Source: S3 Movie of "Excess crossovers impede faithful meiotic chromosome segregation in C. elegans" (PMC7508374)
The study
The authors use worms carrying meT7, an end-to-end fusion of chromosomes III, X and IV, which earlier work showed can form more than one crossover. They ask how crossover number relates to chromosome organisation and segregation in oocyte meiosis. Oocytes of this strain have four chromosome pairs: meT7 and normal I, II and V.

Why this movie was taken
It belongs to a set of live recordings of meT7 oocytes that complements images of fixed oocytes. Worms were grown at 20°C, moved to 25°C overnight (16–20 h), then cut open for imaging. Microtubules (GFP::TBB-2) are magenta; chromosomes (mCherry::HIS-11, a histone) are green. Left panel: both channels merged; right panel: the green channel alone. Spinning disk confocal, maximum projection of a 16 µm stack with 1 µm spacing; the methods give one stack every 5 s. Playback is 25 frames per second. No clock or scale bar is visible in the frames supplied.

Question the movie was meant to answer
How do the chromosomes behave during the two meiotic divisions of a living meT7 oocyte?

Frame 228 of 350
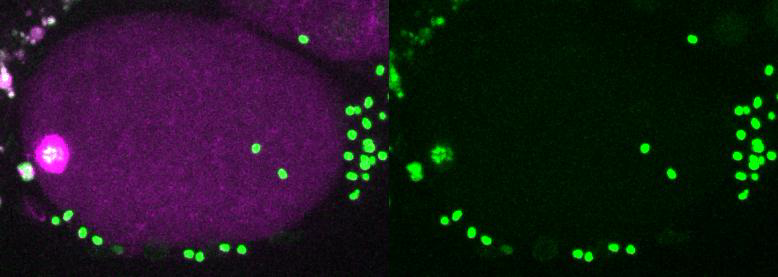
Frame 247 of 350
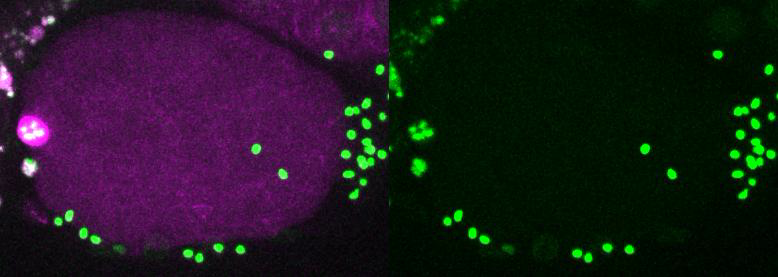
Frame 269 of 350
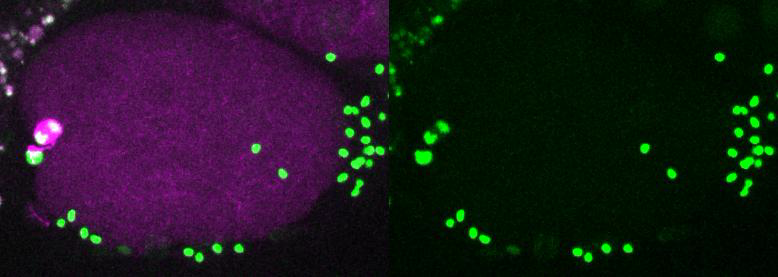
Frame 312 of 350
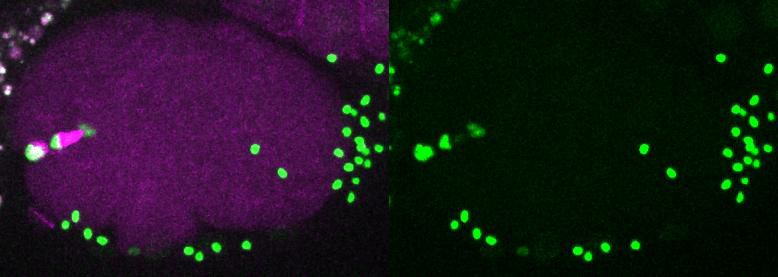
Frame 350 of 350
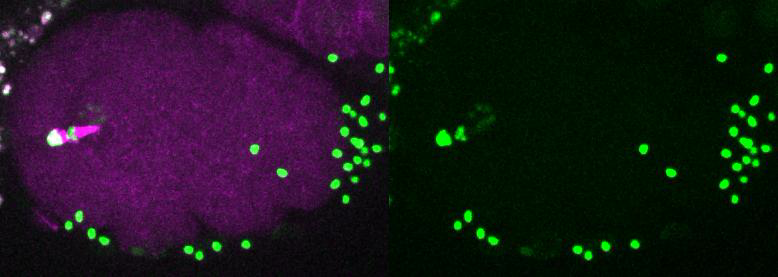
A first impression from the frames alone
The first polar body chromatin moves back inward and lines up behind the anaphase II spindle. Seen: at 200–247 the first polar body mass lies at or outside the tubulin-filled cytoplasm. At about 260–280 it sits in a notch of the oocyte edge. From 310 to 350 it moves inward, closes on the outer meiosis II set and appears flanked by cytoplasm while the nearby edge stays put. Inference: the first polar body failed to seal and is being reabsorbed, or the cortex folded around an intact polar body. Earlier bridging chromatin may have disturbed abscission. If the polar body rejoins, a correct chromosome separation would still end in excess ploidy. Projection of cytoplasm above or below could mimic this.

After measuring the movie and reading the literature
First polar body slides back into egg outline
In one worm egg whose chromosome bridge was reported as resolved, the first discarded chromosome packet moved about 3 µm inward beside the second division spindle until cytoplasm surrounded it in projection; whether it truly re-entered the egg is untested.

Untested first: there is no membrane marker, no single z-plane and no wild-type movie, so whether the first polar body (PB1) truly re-entered the egg, and why it moved, cannot be settled here.

What is seen, in one oocyte. PB1 normally lies fixed in the eggshell. Here it stays at the edge of the cytoplasm until about frame 310, then between frames 314 and 350 moves about 23 px inward (roughly 3.4 µm on an estimated scale) while the nearby oocyte edge stays put or moves outward. Tubulin signal on its outer side rises from 0.10-0.20 to 0.91 of cytoplasm level, without a dark cleft; some of that is cytoplasm refilling a notch. The outer chromosome set of the second division moves inward too, but the gap narrows from about 24 to 18 px, so they are not a rigid pair. Outside objects do not shift to match and no frames repeat.

A tubulin strand, nearly free of histone, extends from PB1 at frames 256-276, and the spindle docks beside it. Against a lasting link: none is visible in the frames viewed from 220 to 250, and the wild-type row of Fig 6 has a filament near PB1 too.

What is inferred. PB1 most likely lies intact in a cortical fold (about 45%); rolling or sliding seen in projection (35%) and true reabsorption (20%) remain possible. A physical link as the mover is about 45%; passive carriage by cortex or cytoplasm explains the same tracks.

Repeats. One of two other movies, S1, shows similar travel (41 px), but there PB1 is fused with the outer set, the paper reports a chromatin tether, and outside signal reaches only 0.65. S2 is ambiguous. That is 2 of 3 meT7 oocytes and no control, so the movement cannot be tied to bridges or to meT7.

Source paper. S3 is presented as a resolved bridge. Fig 6A row iv appears to be this oocyte and shows the alignment but, by frame matching, ends near frame 317. Rows with normal meiosis I also show PB1 close behind the spindle. The one tabulated extrusion failure is in lem-3(RNAi). I found no report of inward return.

Literature. Furrow regression returning chromosomes is known in C. elegans meiosis I mutants, and second-spindle docking at a PB1 midbody in ascidians. What is left as new is the lateness of the movement, in one oocyte. The first check should be single z-planes of the original stacks.

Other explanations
Rivals for question A (with the 45% above these sum to 100%).
1) True reabsorption into continuous cytoplasm: about 20%. For: sector signal 0.76-0.98 all round at 348, no cleft. Against: PB1 stays compact while the retained inner set decondenses from about 312 (weak, the outer set stays compact too); a maximum projection can hide a narrow cleft.
2) Rolling of the egg, or PB1 sliding over its upper or lower face, seen in projection: about 35%. For: the chromatin train translates while the outline barely changes; no z-planes; not measured by cytoplasmic flow. Against: the notch and its closure are seen at the edge.
Rivals for question B (separate from A). Passive carriage by cortical contraction, ring ingression or cytoplasmic flow, about 40%; dissection and agarose mounting as main cause, about 15% (methods confirm both). For: other cortical furrows at 300-350, narrowing gap. Against: none decisive.
Repeated frames and stage drift: excluded.
The reader's link to disturbed abscission by the anaphase I bridge: not tested, as no oocyte without a bridge is available as a movie.

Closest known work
Nearest: PMC7571700 (opened): C. elegans mutant oocytes in which furrows pinch and then regress, releasing chromosomes back (3 of 11 in one group). Same: reversed extrusion. Differs: mutants, within meiosis I, with a membrane marker.
PMC7760350 (opened): ascidian PB1 midbody remnant marks the PB2 site and tethers PB1 to PB2; lists C. elegans as unclear. Same: second spindle docking near a PB1 link. Differs: species, no inward movement.
PMC11222656 (opened): polar-body-bound chromosomes merge into the metaphase II spindle; 1 of 10 no-auxin controls fail. Differs: before metaphase II.
PMC5603424 (opened): PB1 normally immobilised in the eggshell.
PMC4412107 (opened): late univalents caught by the ring; suggests slipping back after ani-3 loss.
PMC1635065 (opened): eggshell mutants never extrude. PMC11581207 (opened): second polar body engulfed later. PMC10569601 (opened): furrow regression in meiosis I.
Left as new: only the late, projected inward movement of a PB1 that had been outside through metaphase II, in one oocyte (plus a joined mass in S1).

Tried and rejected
Repeated or spliced frames: none. Stage drift and inward shift of the whole edge: rejected. Residual chromatin bridge in the strand: histone only slightly above cytoplasm (28-32 against 19), so a very thin thread is not excluded. PB1 tubulin intensity as a sign of refilling: rejected, near the display limit. An unbroken link from meiosis I to the end: rejected, none visible in frames viewed from 220 to 250. S2 as a clean repeat: rejected. My first report's overlapping likelihoods summed to more than 100%; now split into two questions. Cytoplasmic flow analysis to test rolling: not done. Searches for PB1 re-entry in nematodes gave no direct report.

